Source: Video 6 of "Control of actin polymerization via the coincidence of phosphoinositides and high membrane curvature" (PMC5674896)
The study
The authors use liposomes with frog egg extract or purified proteins, and cultured human cells, to test how membrane phosphoinositide lipids and membrane curvature affect actin assembly, including in cells lacking OCRL, the PI(4,5)P2 5-phosphatase mutated in Lowe syndrome.

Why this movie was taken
Earlier work reported moving actin comets in OCRL-deficient patient cells. Here live OCRL-knockout human RPE-1 cells (CRISPR) express the fluorescent F-actin probe F-tractin; contrast appears inverted, so darker means more signal. Three labelled panels, left to right: DMSO (solvent control), wortmannin (2 µM, broad PI 3-kinase inhibitor) and Vps34-IN1 (10 µM, class III PI 3-kinase inhibitor), each applied in serum-free medium 1 h before imaging. Spinning-disk confocal, maximal projection of 4 planes 0.2 µm apart, every 2 s for about 4 min. No clock is printed. The scale bar is unlabelled, probably 10 µm as in the matching figure.

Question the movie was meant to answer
Do actin structures, including any comets, differ in number or movement between control and PI 3-kinase inhibitor-treated OCRL-knockout cells?

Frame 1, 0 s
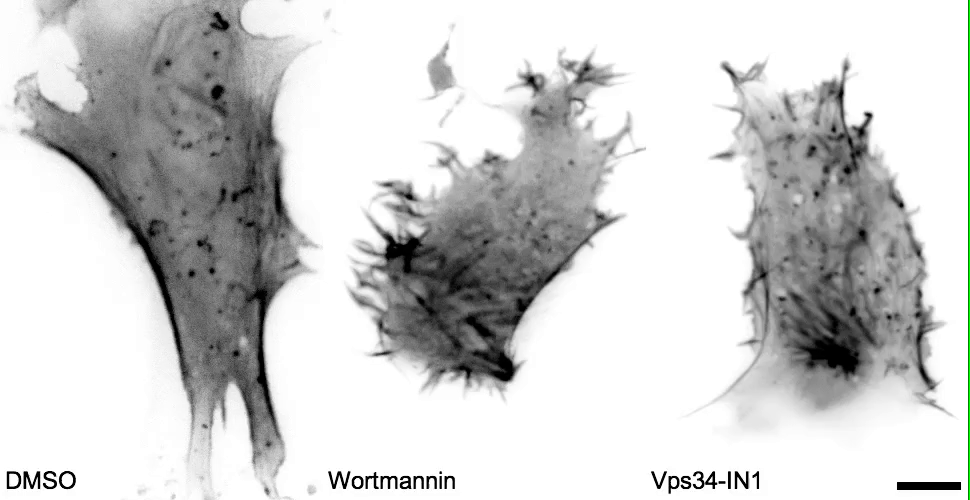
These human RPE-1 cells lack OCRL, which normally strips the 5-phosphate from PI(4,5)P2 on endocytic membranes. Without it, PI(4,5)P2 probably persists on vesicles and endosomes. In Lowe patient fibroblasts, most comets grew from endocytic vesicles that kept their clathrin coat and SNX9 (PMC4358339). In earlier work, PI(4,5)P2 and PI(3)P together on curved membrane recruited SNX9, which promoted N-WASP- and Arp2/3-driven branching. Actin built on one side of a vesicle can push it, trailing a comet. Vps34 makes PI(3)P on endosomes, so the inhibitors ask whether that lipid is needed as well; wortmannin also hits other PI 3-kinases.

F-tractin reports filaments, and each cell has already had an hour of treatment. The DMSO cell is broadly spread, with cables along its concave edges, probably contractile, and puncta and short curved or elongated actin structures across its body. These are comet candidates, but only movement can separate them from endocytic patches or static aggregates. The wortmannin cell bristles with spikes, probably filopodia or retraction fibres, and has thick bundles, a dense marginal cluster and mostly small puncta that stand out less among the bundles. The Vps34-IN1 cell still holds many puncta, plus marginal spikes and a dense tuft of bundles near one end. With one cell per condition, these differences in shape may reflect the drugs or ordinary cell-to-cell variation.

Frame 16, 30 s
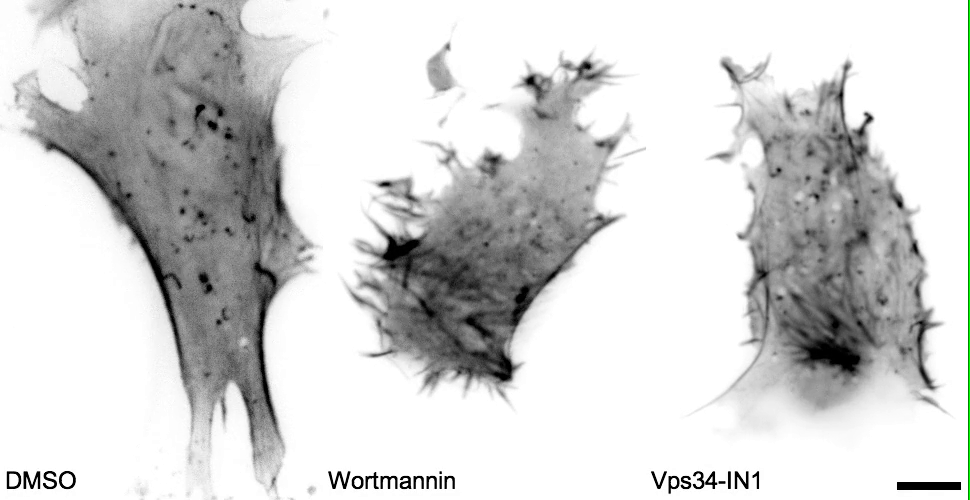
The OCRL-knockout control cell is assembling and dismantling actin comets within seconds, so many of its elongated structures are not static aggregates. In the DMSO cell, a compact F-tractin spot at 16 s sprouts a tail by 20 s and joins a curved strand with a second dense end by 24 s. By 30 s the original spot has faded and a hooked structure remains near the far end. The simplest reading is that the site of assembly travelled away, probably on a vesicle pushed by Arp2/3-branched actin, while older filaments were severed and recycled. Other comets appear along the margins and vanish similarly; some may have left the thin imaged slab.

Both inhibited cells are calmer. The wortmannin cell mainly reshapes its spikes and gathers a denser actin patch at its concave edge. The Vps34-IN1 cell keeps many puncta, but without clear travelling tails; a gap opens at its margin. This fits a PI(3)P requirement, though one cell per condition cannot establish it.

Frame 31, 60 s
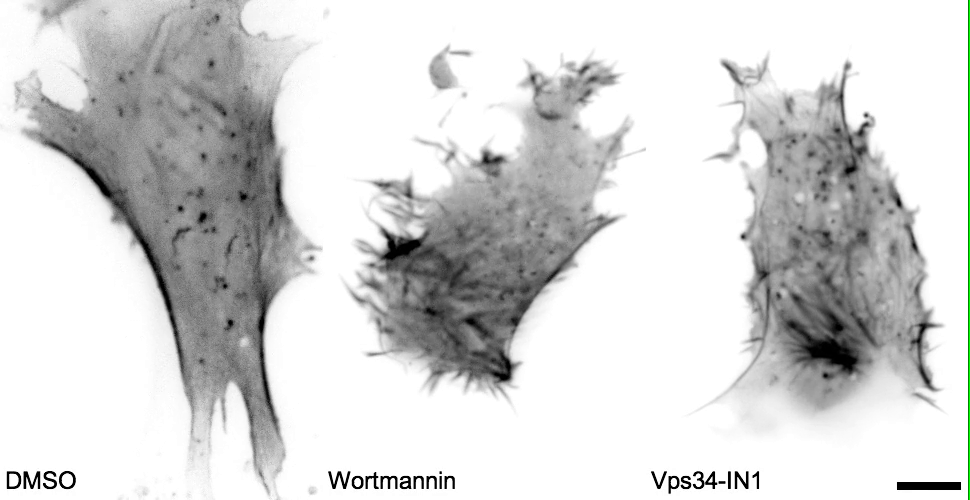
The OCRL-knockout control cell keeps nucleating new comets while old ones decay, so the population turns over within tens of seconds. In the DMSO cell, a thick strand at the concave margin stretches inward by 36 s behind a dense tip; at 40 s its tail has faded while the tip persists, and by 44 s the strand has largely gone. The oldest filaments are probably severed and debranched, perhaps by cofilin, once assembly no longer outpaces loss. The hooked structure above it shrinks to a spot, while its dense neighbour launches a short comet at 32-36 s. New sites take over: a spot just inside the opposite margin, in place since about 36 s, shoots outward at 52-54 s. By 56 s its dense head has reached the margin and only a thin tail points back inward; the head then turns along the edge and the tail is nearly gone at 60 s. The cortex probably stops the cargo leaving and deflects it. Thin wavy tails also form mid-cell.

The inhibited cells still remodel actin, so the drugs have not frozen it: the wortmannin cell dissolves its concave-edge patch and reshapes its spikes. The Vps34-IN1 cell retains many puncta but no clear long tails, suggesting actin can still gather at spots without sustained propulsion.

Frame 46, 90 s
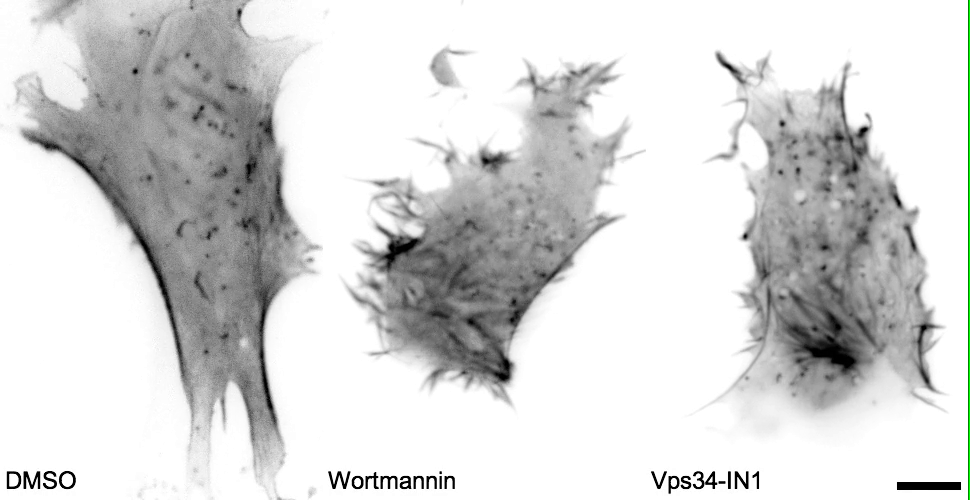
The OCRL-knockout control cell now shows that a comet can pause and then start again. In the DMSO cell, the comet that reached the long concave margin runs along that edge at 60-64 s, as if held against the cortex, and peels off into the cell as a small hook by 66 s. Probably the same structure then condenses into a compact F-tractin spot that hardly moves from 68 to 74 s, becomes a thick rod by 76 s and a C-shaped arc by 80 s. By 84 s the margin end has faded first, leaving a thin hook, and by 90 s it is almost gone. The assembly site probably curved inward while older filaments behind it disassembled. If the bar is 10 µm, the arc grew at about 0.5 µm/s. Mid-cell, a dense rod at 64 s has dispersed by 70 s, and new curved tails are present at 90 s. A round spot that barely moves from 76 to 84 s is more likely a stalled vesicle or endocytic patch.

Neither inhibited cell shows a comparable travelling arc. The wortmannin cell bends its marginal spikes, while the Vps34-IN1 cell keeps its puncta and thickens a marginal projection. Pale round gaps in both may be swollen endosomes, known from other work on PI(3)P loss, but the DMSO cell has one too.

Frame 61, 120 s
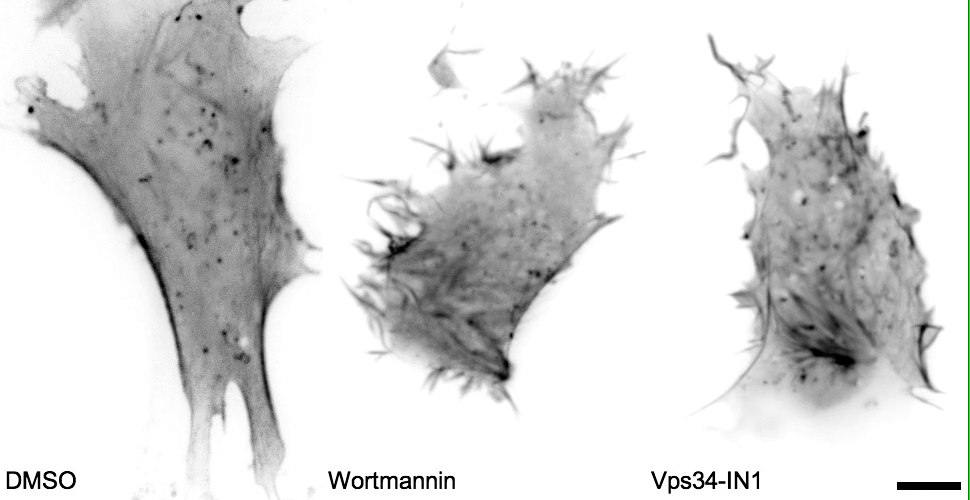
The OCRL-knockout control cell fires comets in a loose burst, then passes through a quieter moment, so its comet number fluctuates from one moment to the next and a single frame would misjudge it. In the DMSO cell, several hooked tails crowd mid-cell at 96 s and have broken into puncta by 104 s. Just above them, a straight rod at 100 s gains a thin tail behind a dense end at 104 s. An arc lies farther along the same path at 110 s, probably the same comet, and only faint remnants remain at 116 s. Nearer the opposite margin, a wavy chain at 104 s gives way to dense clumps, then to one compact spot that stays put and shrinks by 120 s, perhaps vesicles whose actin no longer propels them.

The wortmannin cell thins its dense marginal actin without launching travelling tails. The Vps34-IN1 cell extends a corner projection, so peripheral actin stays dynamic; a few of its spots look slightly elongated, but none makes a clear long run. The contrast still fits PI(3)P supporting propulsion.

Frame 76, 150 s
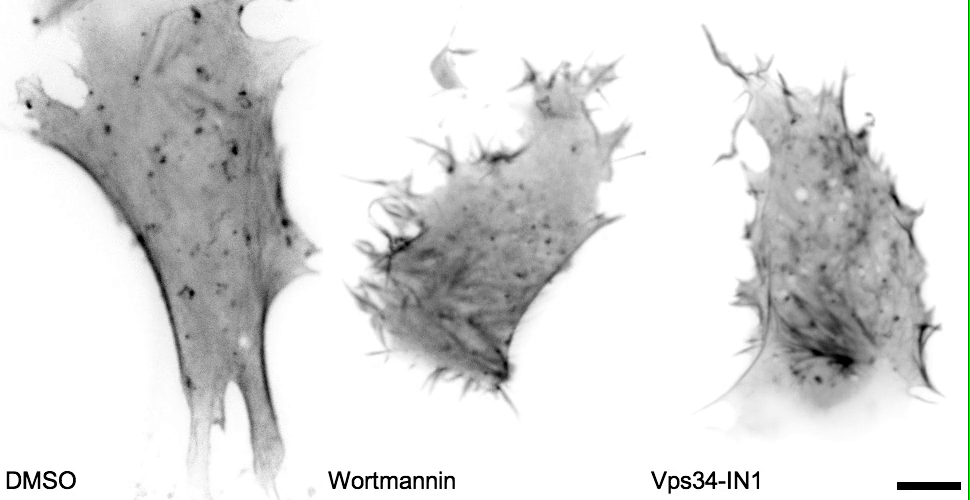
The OCRL-knockout control cell now shows a comet arriving and stalling, which separates propulsion from actin merely persisting at a spot. In the DMSO cell, a round F-tractin spot near the long concave margin stays put from 124 to 136 s. A short rod appears deeper in the cell at 130 s, and a comet, probably the same one, approaches the spot at 136 s with its dense head leading and a fading tail. By 140 s the head coincides with the spot, having advanced roughly 0.7 µm/s if the bar is 10 µm. It then stops: the tail thins by 144 s, leaving a small arch by 150 s. Collision or overlap at different depths is possible. A neighbouring wavy tail appears to run the opposite way, arguing against bulk flow.

The wortmannin cell flickers with small, briefly elongated puncta near its concave margin, so inhibition may be incomplete. In the Vps34-IN1 cell, a dense spot beside the bundle tuft from 130 s fades without a travelling tail, fitting assembly without sustained propulsion.

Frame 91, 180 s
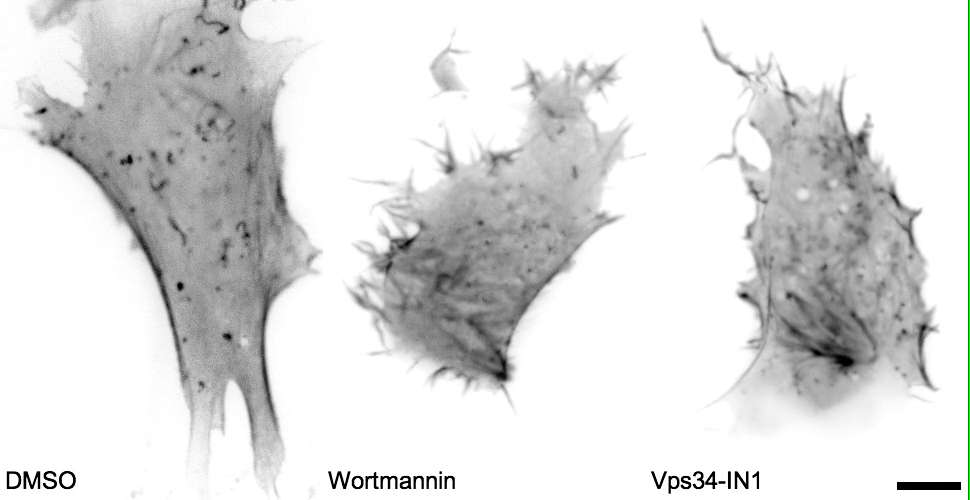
The OCRL-knockout control cell goes through another burst of comets, and many now curl into loops, as expected if force from the actin shell on a small cargo is uneven and keeps turning it. In the DMSO cell, the stalled actin near the long concave margin restarts: its arch bends round into a small ring by 156 s and unravels into a hook by 160 s. Among the arches at the cell's broad end, one comet rises, turns and doubles back from 154 to 178 s, covering some 16 µm at about 0.6 µm/s if the bar is 10 µm. Deeper in the cell, a dense head with a diagonal tail at 170 s becomes clumps by 176 s, then a thin, broken ring about 5 µm wide by 180 s. That is too large for one comet to trace in 4 s; several diverging from one site would fit better.

The wortmannin cell now makes an unmistakable comet of its own: a dense spot among its bundles at 168 s grows a tail, zigzags and hooks round by 180 s at a speed like the control's, so the drug has not abolished propulsion. The Vps34-IN1 cell loses dense spots beside its bundle tuft and shows no clear long-travelling tail.

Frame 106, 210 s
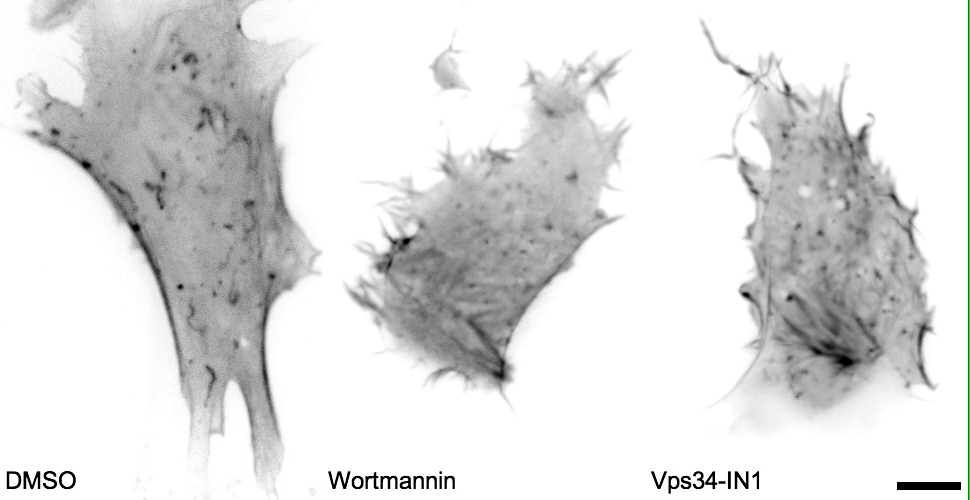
The OCRL-knockout control cell shows comets both meeting and scattering, so their actin can converge on one place as well as spread from it. In the DMSO cell, two comets near the base of the leg-like extensions lengthen at 186-188 s, meet by 190-192 s and form a thick branched junction that shrinks to a clump by 202 s; a new hook grows from it at 206 s. Near the bulging margin, a dense F-tractin clump at 196 s opens into a V by 200 s, breaks into scattered spots by 204 s, and has given way to thin wavy trails by 210 s, supporting the earlier idea of multiple comets from a shared origin. Clustered vesicles moving apart, or one endosome fragmenting, could produce this, but the membrane is unlabelled. A further comet sets out from one leg at 204 s.

In the wortmannin cell, the comet among the bundles turns again at 182-184 s, halts as a compact spot by 186 s, sprouts a short tail at 192-196 s and fades by 200 s: propulsion survives here, though rarely. The Vps34-IN1 cell forms a curl below its bundle tuft at 190 s, but it stays near the same place through 204 s: curved actin alone does not demonstrate propulsion. The contrast persists in frequency rather than as all or none.

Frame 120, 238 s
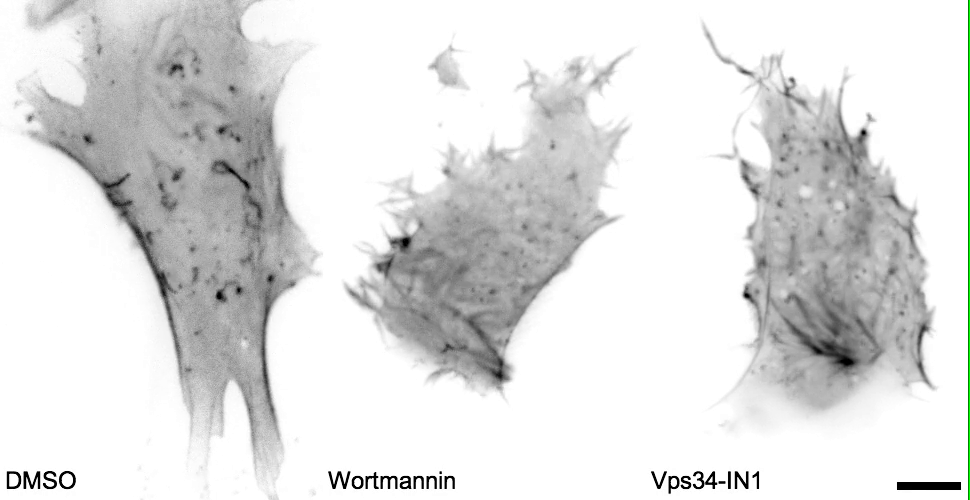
The OCRL-knockout control cell ends with a comet making a U-turn, so the site of assembly can reverse without a straight track. In the DMSO cell, a dense stub near the bulging margin at 220 s grows inward into a rod by 224 s, curls at its leading end by 228 s, and forms a teardrop loop by 234 s as the original straight tail disappears. By 238 s the dense end has headed back outward. Both legs run at 0.5-0.6 µm/s if the bar is 10 µm, so turning did not stop assembly; off-centre Arp2/3 pushing is a likely cause. Across the cell, the comet that set out from the leg strikes the long concave margin by 216 s, follows it at 218-222 s and peels back inward by 226 s, about 18 µm from its start: the edge seems to steer comets rather than end them.

The wortmannin cell launches another comet-like run: a dense spot at 212 s extends along a bundle by 220 s, and a curl leaving that bundle at 226-228 s swings into a thick rod by 234 s. The Vps34-IN1 cell retains puncta and one bent rod that shifts only slowly. Over four minutes, this fits PI(3)P making comets more frequent, though broader drug effects and more cells need testing.

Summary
OCRL-knockout cells probably retain PI(4,5)P2 on endocytic membranes. In the authors' framework, PI(4,5)P2 together with PI(3)P on curved membrane recruits SNX9, which promotes N-WASP/Arp2/3 branching. Actin growing on one side can then push a vesicle, while older filaments disassemble behind it. Only actin is labelled, so vesicles and lipids are inferred here.

The DMSO cell made comets throughout, moving at about 0.5-0.8 µm/s if the bar is 10 µm. One shot outward to the margin, ran along it, peeled off, paused and probably restarted as an arc (50-90 s). Another stalled at 140 s and restarted as a ring by 156 s. Two met at 190-192 s, a clump scattered at 196-210 s, and one made a U-turn at 220-238 s. Comet number fluctuated, dipping near 120 s, but roughly doubled over the movie.

The inhibited cells kept puncta and remodelled spikes and bundles. The wortmannin cell made mostly brief rods, but also a clear travelling comet at 168-184 s and probably another at 212-238 s. The Vps34-IN1 cell made only curls and rods that barely travelled.

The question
Yes, in these three cells. Rapidly changing elongated actin structures were at least six times rarer per unit area in either inhibited cell than in the DMSO cell. The best evidence is the DMSO sequences at 50-90, 126-156 and 204-238 s. Puncta persist under both drugs, so the main loss is of propelled comets. The rare wortmannin comet ran at control-like speed, so the loss is chiefly in number.

The movie answers only partly. It shows one cell per condition, and the cells differ in shape from the start. PI(3)P, SNX9 and drug specificity are not tested. In Lowe fibroblasts, comet tips carried clathrin and SNX9 but mostly lacked Rab5 and the PI(3)P-binding FYVE domain (PMC4358339), so where PI(3)P acts is unclear. A class I PI 3-kinase inhibitor also reduced aberrant actin in OCRL-deficient kidney cells and lowered PI(3)P and PI(4,5)P2 (PMC7550850).

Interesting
1. Comets curl, reverse and follow the cell edge (50-66, 152-178 and 214-238 s). Off-centre pushing could turn the cargo, and the cortex could deflect it; microtubules could too. Turning is clear, its cause unknown. Test: track vesicles labelled with clathrin or SNX9 together with actin in 3D, with and without nocodazole.

2. One site gives rise to several diverging structures (196-210 s; perhaps the broken ring at 176-180 s), and two comets merge (190-192 s). Clustered vesicles could scatter, or one endosome could fragment. Moderately sure of the divergence, unsure of a shared membrane. Test: faster two-colour imaging with a membrane marker.

3. The wortmannin cell's clear comets come late. Inhibition may be incomplete, or some vesicles may not need new 3-phosphoinositide. Low confidence with one cell. Test: image a PI(3)P probe with actin across doses and times, and compare comet number with speed.

